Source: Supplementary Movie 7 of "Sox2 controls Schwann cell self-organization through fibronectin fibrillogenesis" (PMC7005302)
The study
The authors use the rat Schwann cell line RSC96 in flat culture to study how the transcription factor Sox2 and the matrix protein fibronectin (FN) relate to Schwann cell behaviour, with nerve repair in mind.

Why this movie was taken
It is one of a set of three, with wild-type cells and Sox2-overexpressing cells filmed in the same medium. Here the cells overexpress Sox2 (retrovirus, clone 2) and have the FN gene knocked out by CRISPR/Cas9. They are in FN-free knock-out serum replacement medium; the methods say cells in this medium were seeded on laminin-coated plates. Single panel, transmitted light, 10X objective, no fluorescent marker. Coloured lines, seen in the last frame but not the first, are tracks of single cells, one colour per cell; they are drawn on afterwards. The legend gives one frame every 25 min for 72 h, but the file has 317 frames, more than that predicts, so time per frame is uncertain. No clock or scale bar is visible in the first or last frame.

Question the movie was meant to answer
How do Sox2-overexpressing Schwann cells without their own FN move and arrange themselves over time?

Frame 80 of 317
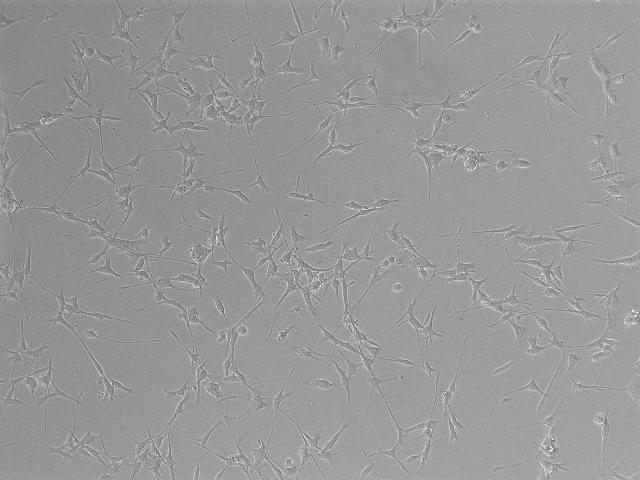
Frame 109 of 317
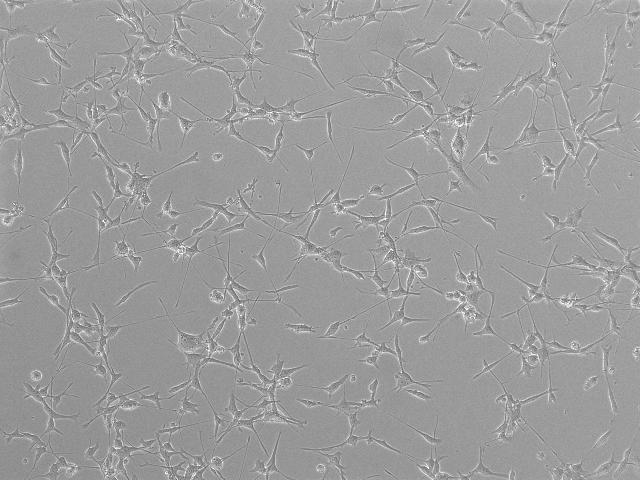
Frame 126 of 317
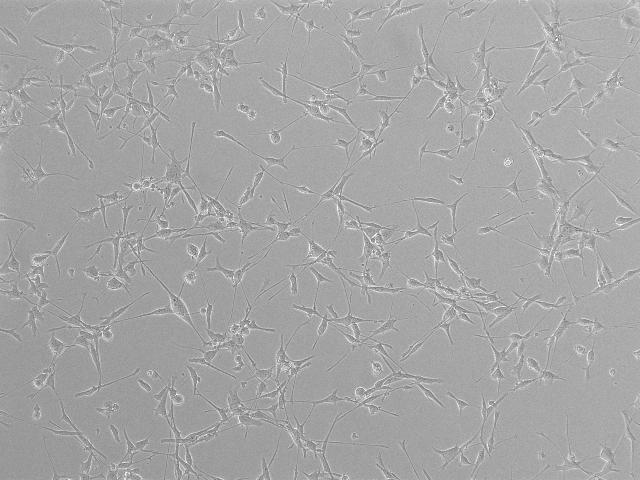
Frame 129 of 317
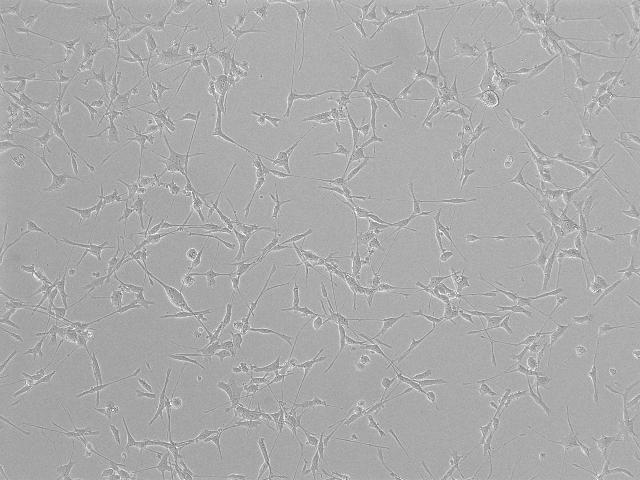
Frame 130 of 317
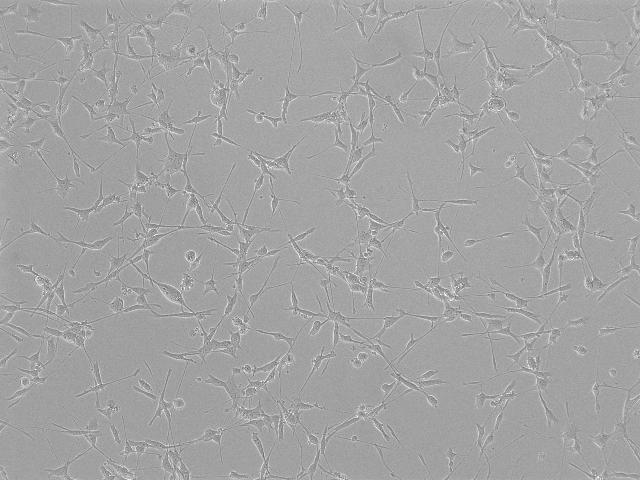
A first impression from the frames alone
At least two giant, granular cells arise at separate sites and persist without a clear division. Seen: a very broad granular cell is obvious at lower left by frame 109. It is tethered at 126-130, granular beside a hub at 136-163, polygonal and process-free at 172, triangular at 181-193, and beside cell 2's path at 199-235. A granular rounded cell nearby at 80-91 may be its earlier form. From about 253 several broad granular cells sit in the hub there. The upper-right giant cell is independent, so this is not a single oddity. Established: in other cells, weak matrix adhesion can impair the last steps of cytokinesis and produce binucleate or polyploid cells. Inference: with high Sox2 and no fibronectin, some cells may complete DNA replication but fail to divide. Fusion, engulfment, swelling, senescence or clonal history are alternatives. Identity between distant frames is not certain.

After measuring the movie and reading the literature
One oversized Schwann cell, not specific to knockout
One unusually large, granular nerve-support cell can be followed for about 160 frames without dividing, but another large cell was followed in a similar way in the film of normal cells, and whether the knockout makes such cells commoner could not be counted.

Whether these cells are polyploid, and whether lost fibronectin (FN) makes them commoner, is untested: the film shows no nuclei, and my segmentation could not count giants.

What is seen is narrower than claimed. One of the two named giants holds. At lower left a broad granular cell can be followed by eye from about frame 77 to 240. It rounds, spreads, stretches into a tethered spindle, becomes a polygon, then a triangle, and is not seen to divide. In eight frames its outline encloses 276-500 square pixels, against 65-96 for eight small compact cells; against typical bodies the excess is smaller. After about 244 a hub and the drawn tracks hide it.

The second does not persist. The ball at upper right begins as at least two bodies pressed together, loses its outline at 181-183 and leaves two broad dark bodies. That may be division, rupture or an aggregate opening.

Whether giants arise here is also unclear. A broad cell was already at the lower-left site at 35-48, but its identity with the later giant is not secured. Two other early candidates weakened on checking: the frame 1 polygon shrinks within a few frames, and the frame 44 shape separates into at least two cells.

One stretch favours failed division. Where the giant later emerges, a refractile body stays round for about 16 frames, while two ordinary neighbours round and split within two to four. But this is one event at most, in a crowded hub, with no furrow seen, and the body may be dying or loose.

The controls argue against a need for this genotype. In movie 5, one large wild-type cell was sampled from 100 to about 181, moving and reshaping without a division seen. It is one cell, sized by eye, in a line differing in Sox2 as well as FN. Round bodies in movies 1, 2 and 6 are only candidates; the movie 1 ball never spreads and may be dead. In Figure 4a, nuclei look larger in Sox2 cells with FN than in the knockout, opposite to the proposal. Counts show no difference in this medium, though the knockout counts are lower than wild-type in normal medium. The knockout is one clone.

Weak adhesion giving binucleate cells is known elsewhere. The passages read do not mention giant cells; the image of Supplementary Figure 4, with stained knockout nuclei, could not be opened. Most likely this is an occasional oversized cell of an immortalized line. Counting stained nuclei in all three lines would settle it.

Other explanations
1. Failed division because of FN loss (about 10%). Test needed: nuclei in giants, furrow regression on film, and frequency against Sox2 cells with FN; none could be done. For: a refractile round body stays round at 51-66, about 16 frames, where the giant emerges at 77, while 2 ordinary neighbours rounded and became two-lobed in about 2-4 frames (53-59, 75-77); weak adhesion blocks abscission in other cells. Against: identity at 49-52 and 66-77 not secure; a broad cell was there at 35-48; no furrow seen; the body may be dying or loose; large cell in wild-type; laminin was used for KSR cells per the task text, and FnKO cells form adhesions on it (Fig. 3f).
2. Overlapping cells or aggregate. Lower-left: unlikely (about 5%), single outline when isolated at 83-91 and 171-188. Upper-right: about 50% for that body. Shown to happen in this film at frame 44.
3. Swelling or senescence of one cell, any cause (about 15%): not excludable; continued movement and reshaping speak against a dying cell.
4. Fusion or engulfment (about 10%): a dark granular partner adheres at 42-81; no merging seen.

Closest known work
PMC3741384 (opened), nearest: integrin-beta1-null GD25 cells held in suspension fail abscission, become multilobular, and about 19% are binucleate after re-attachment against 9%. Same: poor matrix contact and failed division. Differs: full detachment, nuclei counted. PMC4571092 (opened): fibroblasts on soft gel (about 23%) or with beta1 knockdown (about 26%) become binucleate. PMC6702736, PMC5058720 (not opened, abstracts): adhesion needed for abscission. PMC5923373 (not opened, abstract): polyploid giant cells are common in tumour-derived lines; RSC96 is not tumour-derived. Left as new: only that one such large, undivided, motile cell is visible in this FnKO film and one in the wild-type film; no paper on giant cells in RSC96 found in 3 searches.

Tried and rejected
Whole-frame area counting of giants in movies 7, 5 and 1: could not isolate the known giant; top hits in movies 5 and 1 mostly clusters; fractions above 500 px2 (1.0%, 5.4%, 3.8%) are therefore not giant-cell rates. Halo contour failed on the upper-right ball, movie 1 frame 172, movie 5 frame 172, and movies 2 and 6; movie 1 frame 2 offset; 1 of 9 small-cell contours failed. Frame 44 as an early giant: rejected as overlap; frame 1 polygon as a lasting giant: weakened. My earlier statements that equal giants are present in frames 1 and 44 and that similar cells repeat in 4 of 4 movies are withdrawn. Repeated frames: none.

